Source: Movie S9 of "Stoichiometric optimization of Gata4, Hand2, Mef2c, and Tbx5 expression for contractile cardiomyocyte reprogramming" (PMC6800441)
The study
The authors use retroviruses to express the cardiac transcription factors Gata4 (G), Hand2 (H), Mef2c (M) and Tbx5 (T) in mouse embryonic fibroblasts. All four genes sit on one vector, joined by 2A peptides; the position of Hand2 is changed to alter relative protein levels, and the vectors are compared with a three-gene M-G-T vector.

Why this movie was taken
It is one of two example fields for the M-G-H-T vector, in a set also covering M-G-T-H and M-G-T. Wild-type mouse embryonic fibroblasts were transduced, kept in induction medium with two Tgf-β inhibitors, and filmed live at day 18 after transduction with a 20X objective. It is a single greyscale panel that looks like transmitted light (the exact mode is not stated); no fluorescent marker is described. No clock or scale bar is visible in the frames provided, and the frame interval is not stated. Many of the file's frames are repeats (about 57 distinct of 347).

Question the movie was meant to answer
Do any cells in this field move by themselves, and if so where and in what pattern over time?

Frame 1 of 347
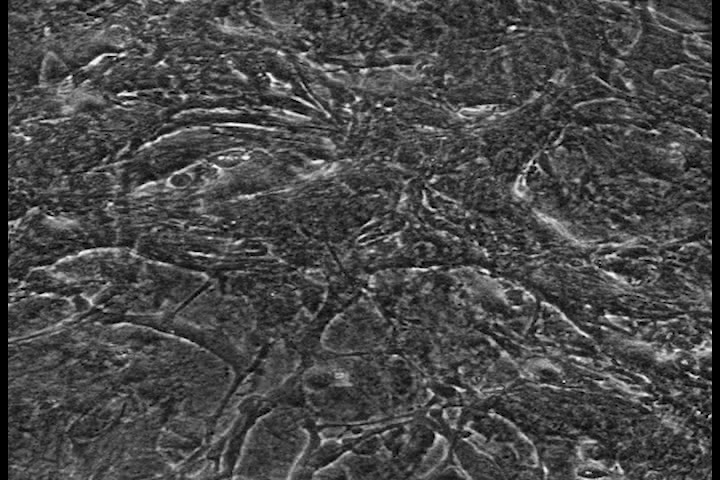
These mouse embryonic fibroblasts, 18 days after transduction, have formed a crowded, probably heterogeneous layer. In the upper half, elongated cells lie side by side in curved bundles that converge on a common point. In the lower half, broad, flat cells meet at sharp borders crossed by thin processes. One spindle-shaped cell in the close-up contains a round, rimmed body, either a nucleus or a vacuole, and a row of bright granules. Elongation and alignment are also typical of dense fibroblasts, so shape alone does not identify reprogrammed cells.

Mef2c, Gata4, Hand2 and Tbx5 together switch on cardiac genes, and the Tgf-β inhibitors oppose the pro-fibrotic signalling that maintains fibroblast identity. In other work, fewer than 5% of embryonic fibroblasts given these four factors alone went on to beat, and adding two microRNAs and a Tgf-β inhibitor raised this to about 60% (PMC4579788). A beating cell needs assembled sarcomeres and rhythmic calcium cycling: depolarisation lets calcium in, the sarcoplasmic reticulum releases more, myosin pulls on actin, and calcium is pumped back so the cell relaxes.

The movie tests whether any cell has this whole chain working. A beating cell should shorten and recoil repeatedly, tugging on attached neighbours that may only be passengers. No sarcomeres can be resolved here, and a single frame cannot show contraction, so this frame serves as the first reference, whether or not every cell is at rest in it.

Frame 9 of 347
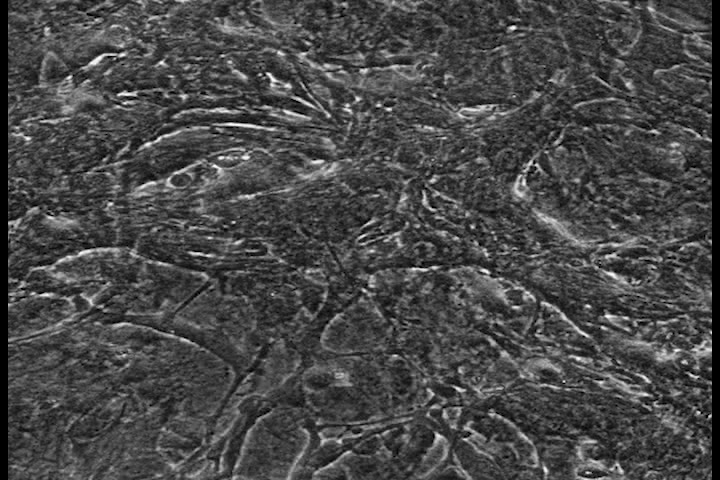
The cells are shown at the same instant throughout this interval, because the file repeats one moment. The converging bundles, the flat cells below them and the curved, bright-edged cell border in the close-up therefore necessarily keep their shape and spacing.

No biological time has passed, so this says nothing about whether the field holds beating cells. A cardiomyocyte between contractions, with its cytosolic calcium low and few myosin heads pulling on actin, would look the same in one instant as a fibroblast that cannot beat, and so would a cell caught partway through a contraction. The steady tension that probably keeps the elongated cells taut would come from non-muscle actomyosin, which needs no sarcomeres. The test remains whether any one place shortens and then recoils.

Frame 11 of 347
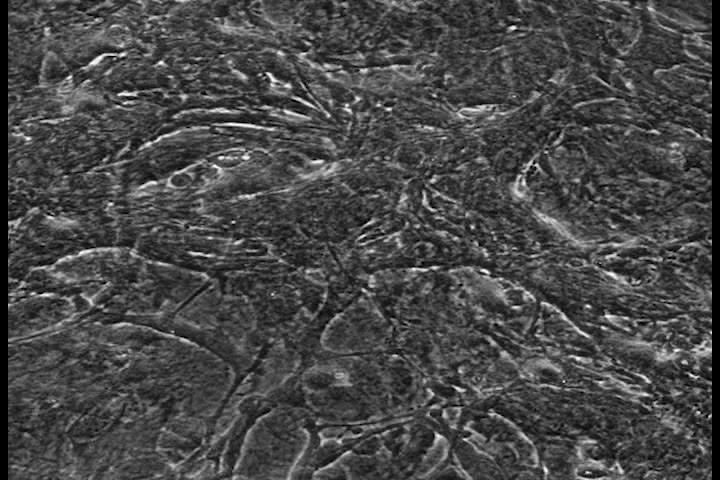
The layer makes its first small local movements in this step, all too slight to see at normal size. The upper part of the hooked border slides by about 2% of the width of the spindle cell's round body, and parts of the outermost arched bundle and the tapered end of the spindle-shaped cell shift by a similar amount. The tips that converge near the centre, the fan of thin processes beside them and most of the broad flat cells below stay almost fixed.

Because some cells move while others do not, drift of the whole field does not explain it. Active pulling by sarcomeres or by non-muscle myosin could, and so could passive tugging by a neighbour. With only two moments, the hook could be entering or leaving a contraction, and no shortening with recoil has been shown. The hook is a place to watch, but its movement alone does not say which cell has working sarcomeres.

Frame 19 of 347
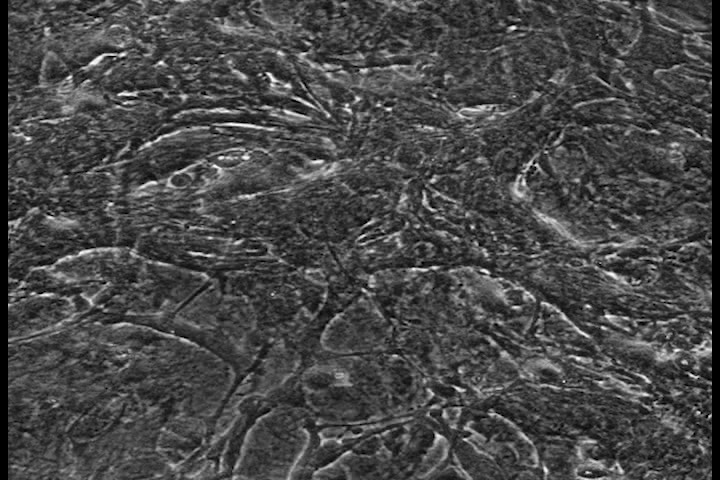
The cells again stand at a single instant, because the file repeats the previous moment across this interval. The curved, bright-edged border, the rounded body beside it, the strand running away from its bend and the aligned cells below keep their positions for that reason.

A cell shortening along that border should straighten or tighten the curve and draw the strand with it, but a repeated moment cannot test for this. The curve probably reflects a balance between actomyosin tension and adhesion to neighbours and matrix, which fibroblasts and reprogrammed cells alike can maintain. Whether the small slide seen along this border belonged to a beat has to be judged from its position at the next true moment.

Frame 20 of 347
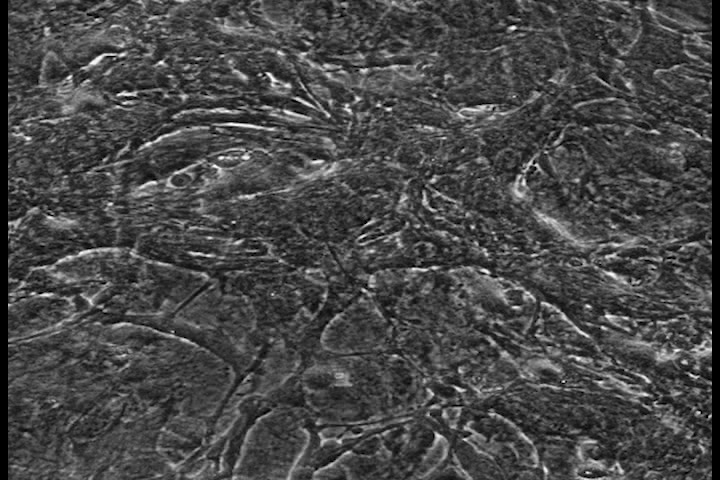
The cells in the strip between the hooked border and the arched border of the broad cell pull together in this step. The end of the strip nearer the convergence and the far end move toward each other, shortening the stretch between them by about 2%, and a bright streak in its middle shifts toward the hook. The movement fades to either side, which places its source within the strip.

This opposed movement is what an active shortening should produce; a passenger would be carried in one direction, and drift would move everything equally. It fits sarcomeres pulling after calcium release, although non-muscle myosin could also shorten a cell, and no sarcomeres can be seen. The arched border, the dark round body beneath it and the narrow cleft barely follow, so the pull is weak or is absorbed by the soft matrix nearby. Whether the strip springs back is the next test.

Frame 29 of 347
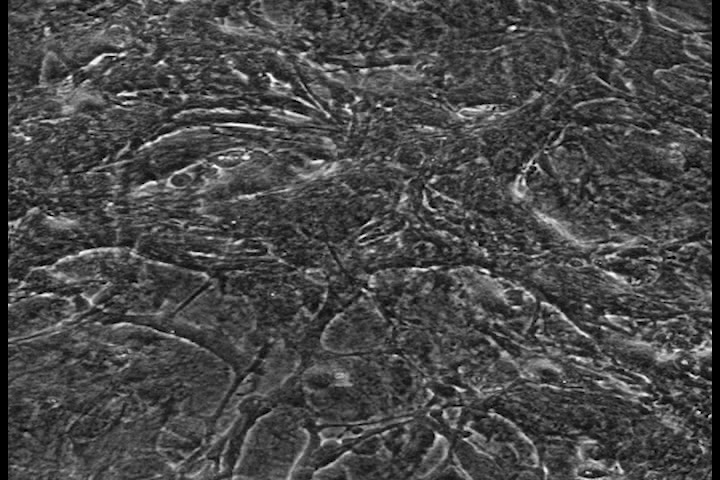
The strip between the hooked and arched borders recoils, reversing the shortening of the previous step. Its far end and the bright streak return fully and slightly overshoot, while the end nearer the convergence returns about halfway. Shortening followed at once by re-lengthening is the mechanical signature of a twitch, as expected when calcium is pumped back and myosin lets go, and it is hard to explain by a cell crawling. It makes this strip a candidate beating site, although sarcomeres and calcium are not seen.

Movement also appears elsewhere. The knot of crossing thin processes among the lower flat cells shifts by about 2% of the width of the spindle cell's round body, and a patch in the upper arched bundle slides along its length. These places moved little during the strip's shortening, so they are probably not passengers of it. In the spindle-shaped cell, the granule row and round body stay within a very small distance of where they were.

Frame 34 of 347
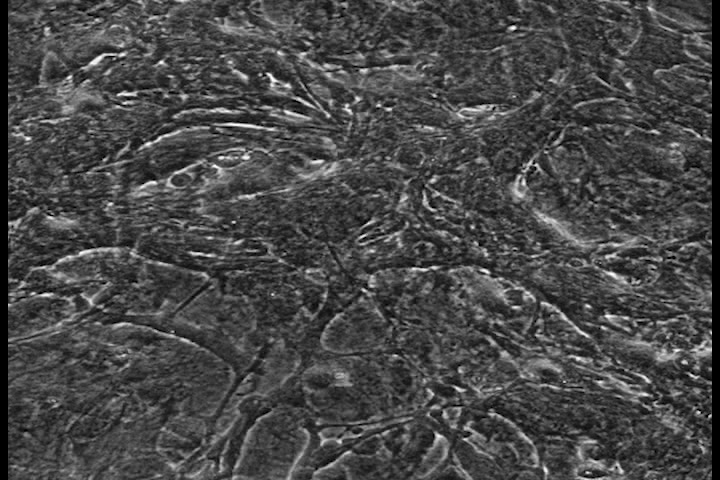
The cells are held at one instant over this interval, because the file repeats the same moment. In the spindle-shaped cell, the round rimmed body and the row of granules keep their spacing, as do the long arched borders above and the slender process at the tapered end of the bundle.

This neither supports nor weakens the idea that the strip beneath the hook has just twitched and relaxed. In a repeating beater, a rest of unknown length should follow recoil, with calcium low and the cell held by passive elasticity and non-muscle tension, but a repeated moment cannot show how long that rest lasts.

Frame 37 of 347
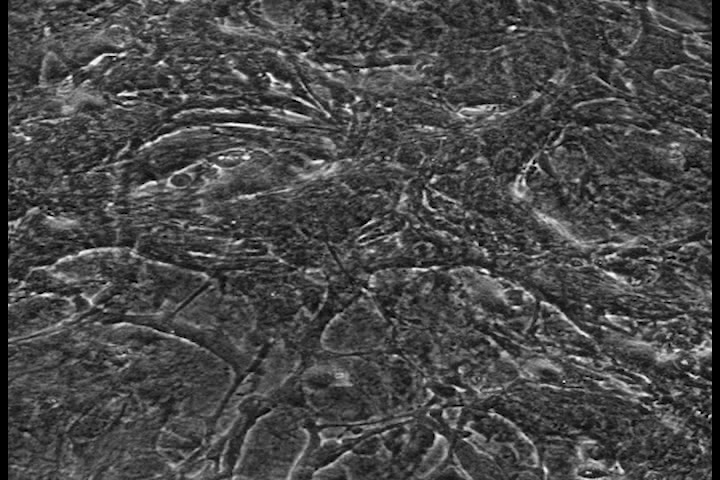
The broad cell's arched border moves at its shoulder in this step. The stretch beside the narrow cleft shifts inward, toward the dark round body, by about 2% of the width of the spindle cell's round body, and the movement dies away a short distance along the arch on either side. Some streaked, aligned cells well beyond the cleft slide the opposite way, and the fan of processes near the convergence returns from a small shift of its own.

Opposite movement on the two sides of the cleft means that tension across this region is unbalanced. A contraction inside the broad cell could draw its border inward, while a separate pull acts on the streaked cells; one source stretching the region between them is also possible. The knot of thin processes among the lower flat cells springs back from its last shift, so it too has now moved out and returned. The inward step of the arch has not yet shown a recoil, so calling it a beat would be premature.

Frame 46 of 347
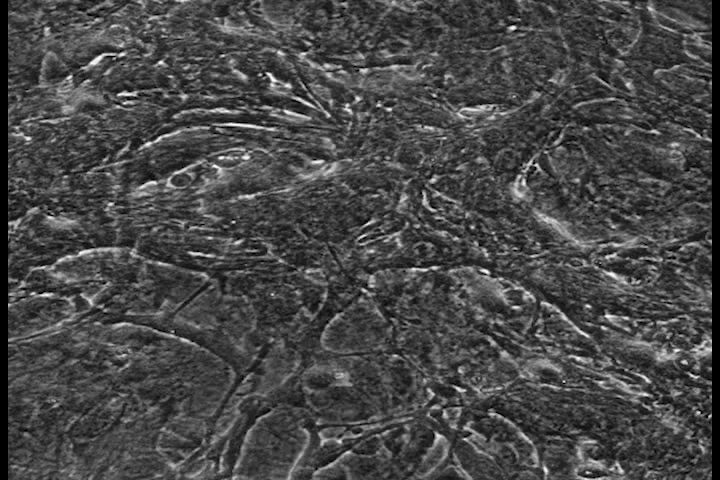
The knot of crossing thin processes among the lower flat cells is pulled again, along the same diagonal as before, by about 2 to 3% of the width of the spindle cell's round body. The movement is strongest at the knot and falls away within a short distance, so the force is local. At the same time, the arched border beside the cleft moves most of the way back, completing an inward pull and release, and streaked cells beneath the spindle-shaped cell slide along their length.

A second pull in the same direction at the knot is what a repeating contraction should look like, with the processes serving as tethers that either contract themselves or are drawn by a neighbouring cell. Rounded outlines near the convergence, probably nuclei, stay nearly in place, so that region is not obviously involved in this pull. Two excursions are too few to establish a rhythm, and nothing here shows sarcomeres.

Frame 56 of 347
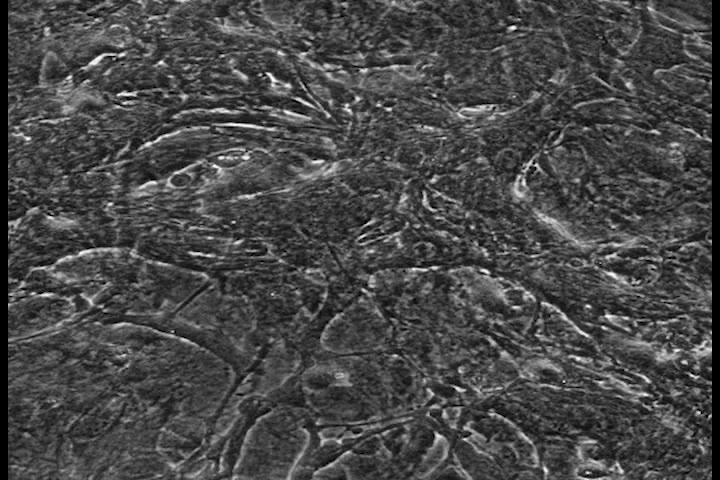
The knot of thin processes among the lower flat cells springs back fully from its latest pull and slightly past its earlier position. This is its second out-and-back movement along one diagonal, and the surrounding flat cells hardly follow. Fast reversal of this kind suits a contraction and relaxation better than a process slowly extending or retracting, although a tug from an unseen cell above or below the plane would look alike.

Under the spindle-shaped cell, the streaked cells slide back along their length as well, after moving in the previous step. The spindle cell's own rimmed round body and granule row stay almost fixed, as does the peaked corner of the flat cell with its thin process. The sliding streaks are therefore not carrying that cell with them. The broad flat cells farther from the bundles remain still and act as a built-in reference against drift.

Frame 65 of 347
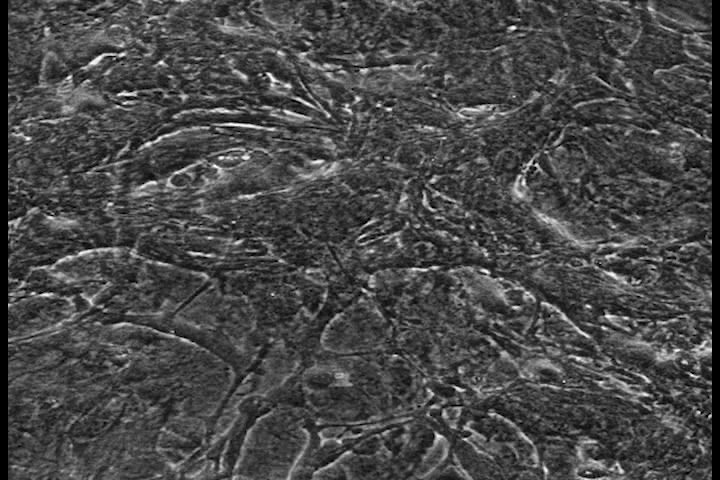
The layer is quieter over this interval than in the steps before it. The knot of thin processes, the arched border at the cleft and the strip beneath the hook all stay close to their relaxed positions. Around the convergence, the spindle-shaped cell with its rimmed body and granule row and the oblique border beneath it keep their spacing to within a very small distance. Small slides persist in parts of the upper arched bundle.

The places that had just pulled and released therefore rest together here, as they should if calcium stays low for a while between contractions. The looped processes and the thin, dark process beyond the grainy expanse hold still, so no strong pull is crossing it. A beat completed between these two moments would leave the same picture, so the quiet shows only that little is held shortened now.

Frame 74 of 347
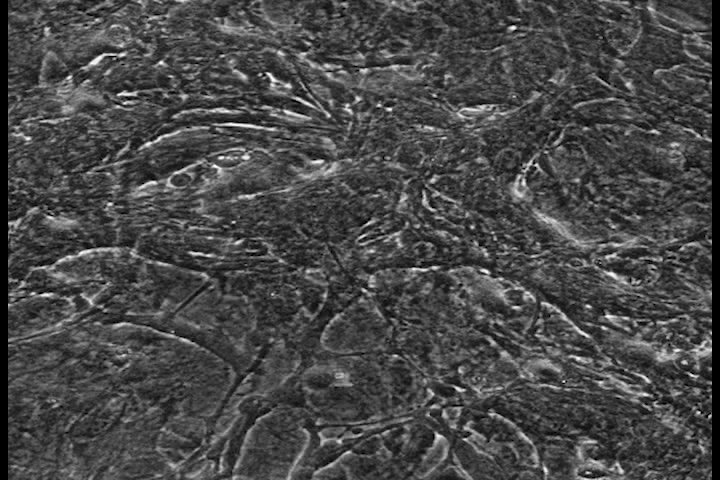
The layer stays quiet for a second step. Between the hooked, bright-edged border and the arched border of the broad cell, most of the streaked cells, the tapered bright edge and the round body at the arch's shoulder keep their spacing. The strip that shortened and recoiled earlier is at its relaxed length, and the cleft border hardly moves.

Small slides near the far end of the strip, in the upper bundle and beside the hook are scattered and share no direction, so no single contracting cell stands out. Rounded outlines beside the hook and along the strip, perhaps nuclei or vacuoles, show no coordinated movement. The interval contains one new moment, so it gives one more sample of rest between pulls and cannot say how long that rest lasts.

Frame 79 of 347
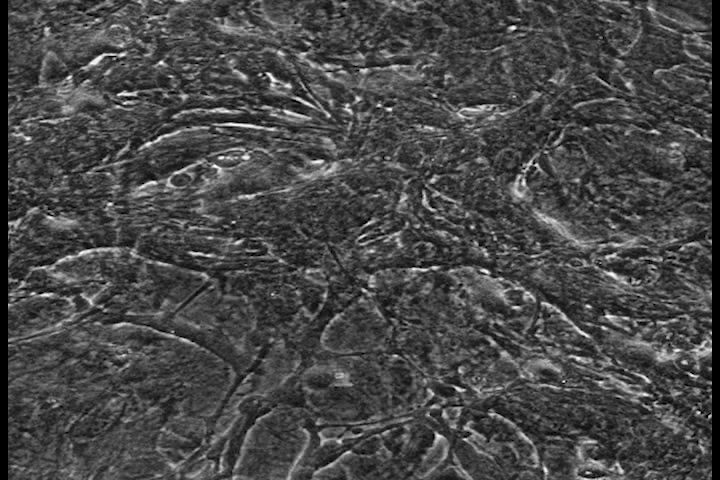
The cells are shown at one instant over this interval, because the file repeats the same moment. The cell bounded by the bright hooked border keeps its bend, the large round outline inside it (possibly a nucleus) stays at the same distance from that border, and the streaked cells leading to the arched border do not slide.

The match carries no evidence about beating. The file shows each moment for roughly eight to ten frames, so a step this short often contains no new one, and a rest between pulls has to be judged across true changes instead.

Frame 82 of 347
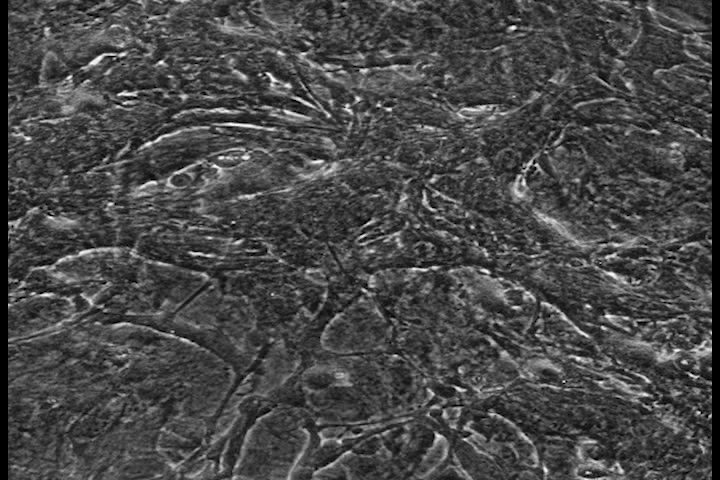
The patch between the convergence and the hooked border moves sharply in this step. Fine structures there shift away from the hook and toward the arched bundle by about 2 to 3% of the width of the spindle cell's round body, while the round outline beside the hook stays put. The knot of thin processes among the lower flat cells is pulled a third time, again along its usual diagonal. Streaked cells beneath the spindle-shaped cell slide along their length in the same step.

After two quiet steps, several separate places have moved together, in different directions. Independent contracting cells, or one pull spread through a shared matrix, could both do this. The third pull at the knot, with the same direction each time, strengthens it as a candidate for repeated contraction. In the spindle cell, the rimmed round body and granule row stay fixed, so that cell is not visibly shortening and its neighbours are sliding past it.

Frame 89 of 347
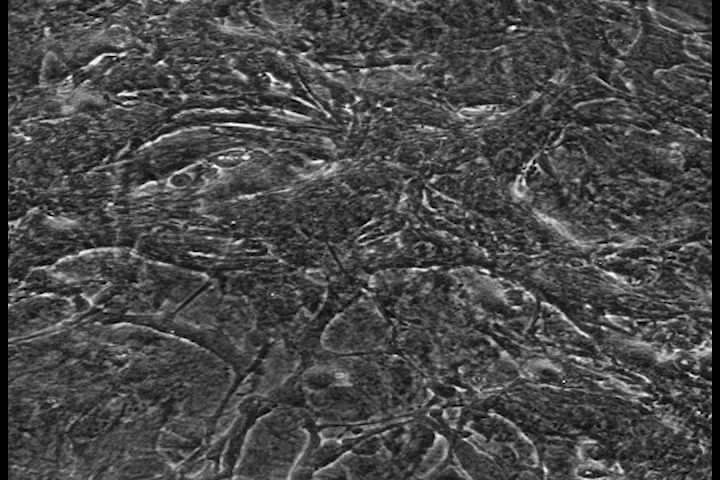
The cells stand at one instant over this interval, because the file repeats the same moment. In the spindle-shaped cell, the rimmed round body and the granule row sit where they did before, and the arched borders above, the thin process at the arch's tapered end and the small peaked cell farther out all stay in register.

The patch between the convergence and the hook and the knot of thin processes are simply held at their displaced positions. This must not be read as a sustained contraction, because no biological time has passed. Whether they relax will show at the next true moment.

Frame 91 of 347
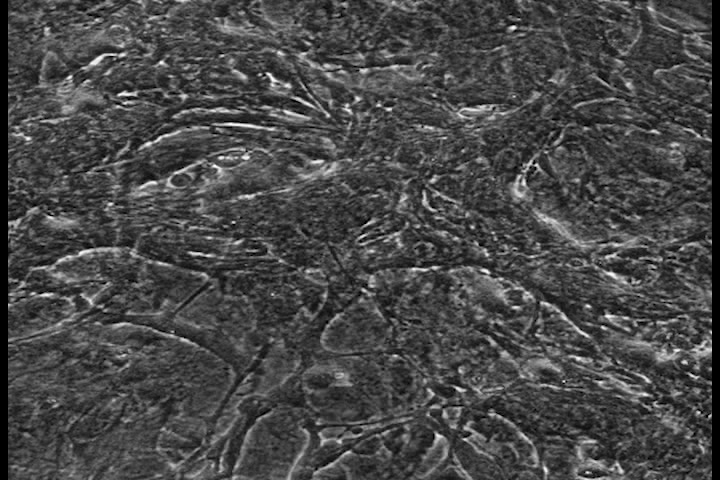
The patch between the convergence and the hook recoils in this step, returning most of the way after a single displaced moment. The streaked cells beneath the spindle-shaped cell slide back too, and the knot of thin processes gives up part of its pull. Quick release after a brief pull is what relaxation should look like, and it makes slow crawling an unlikely cause.

Elsewhere a new pull begins. The arched border of the broad cell moves inward beside the cleft, toward the dark round body, as it did once before and by a slightly larger amount, about 3% of the width of the spindle cell's round body. The tips near the convergence slide back toward their bundle. The inward pull at the cleft now has a repeat in the same direction, so the broad cell, or a cell attached to its shoulder, joins the candidates. The spindle cell's round body and granules stay fixed.

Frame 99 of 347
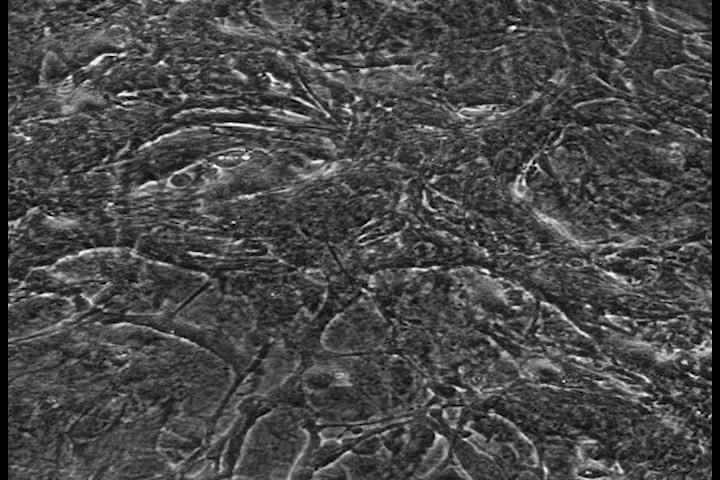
The cells are shown at one instant over this interval, because the file repeats the same moment. The spindle-shaped cell keeps its rimmed round body and granule row at the same spacing and its borders no farther apart. The arched borders above it, the thin process at their tapered end and the small peaked cell beyond also stay in register.

The arched border beside the cleft is likewise held in its inward position, but this says nothing about how long the pull lasts. The match does not test for beating, and the candidates remain those places that moved and returned across true changes.

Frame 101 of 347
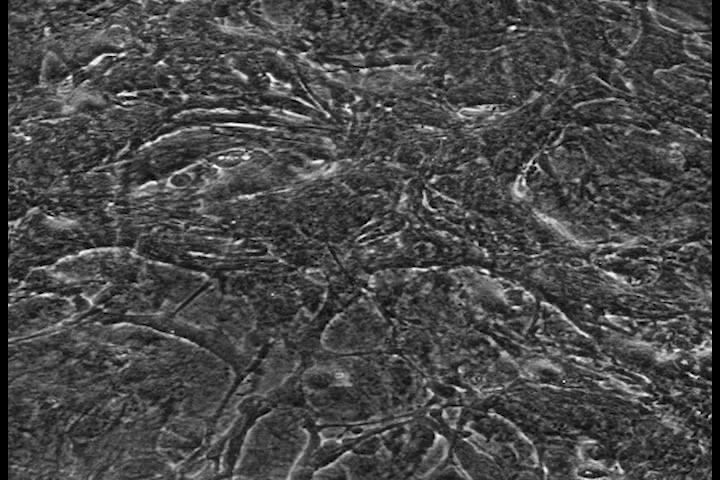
The upper arched bundle draws together along its length in this step. Cells near its middle slide toward the convergence while the tips at the convergence slide back toward them, and the two parts approach by nearly 1% of the distance between them. The strip beneath the hook also shortens again, more weakly than before: its middle and far end move toward each other by about 1%.

Opposed movement within one bundle places the pull inside it, so here the aligned cells are probably contracting themselves or contain a contracting member. Alignment would help, because cells shortening in the same direction add their force. For the strip this is a second shortening near the same place, which fits a repeating contraction, though the interval between the two cannot be given in seconds. In the spindle-shaped cell, the rimmed round body and granule row stay fixed, and the arched border at the cleft begins to relax outward.

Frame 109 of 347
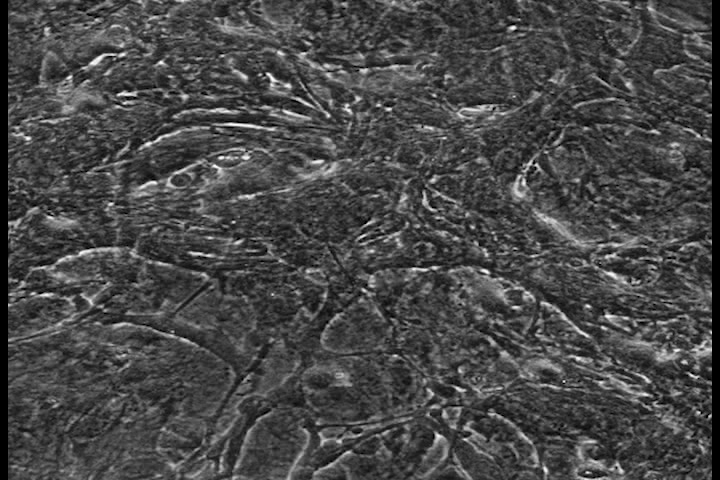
The cells are shown at one instant over this interval, because the file repeats the same moment. The spindle-shaped cell keeps its rimmed round body and granule row at the same spacing, and the arched borders above it, the thin process at their tapered end and the small peaked cell farther out stay in register.

The bundle is therefore frozen in its drawn-together position, with no sign of whether it would hold or release. Only the next true moment can show whether the tips spring back toward the convergence.

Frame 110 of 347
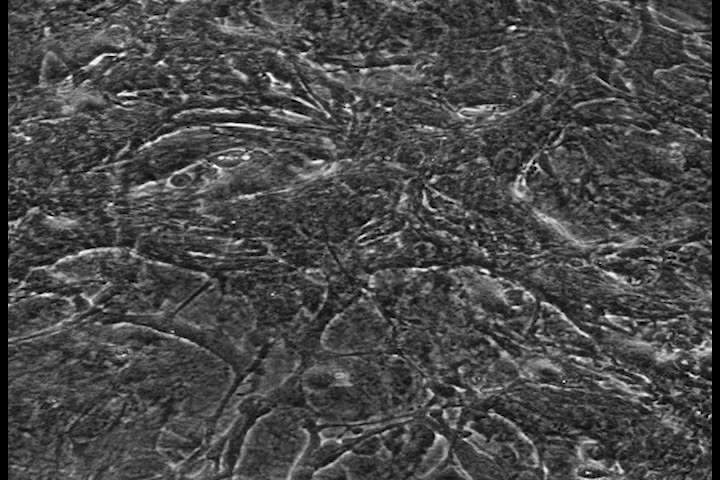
The tips of the arched bundle spring back toward the convergence, by about 3% of the width of the spindle cell's round body, while cells near the middle of the bundle have hardly begun to return. The bundle's pull is thus partly released, from the tip end first. The far end of the strip beneath the hook also moves back, as expected if its second shortening is relaxing.

The outer tapered end of the spindle-shaped cell slides outward in the same step, by about 5% of that width, but its round body and granule row stay nearly fixed. A cell shortening along its axis should pull its end inward, so this looks more like an end being stretched by a neighbour, or released by one. The knot of thin processes is pulled once more along its usual diagonal. Several places thus pull and release at different moments. They probably contain contractile cells, but no common beat links them.

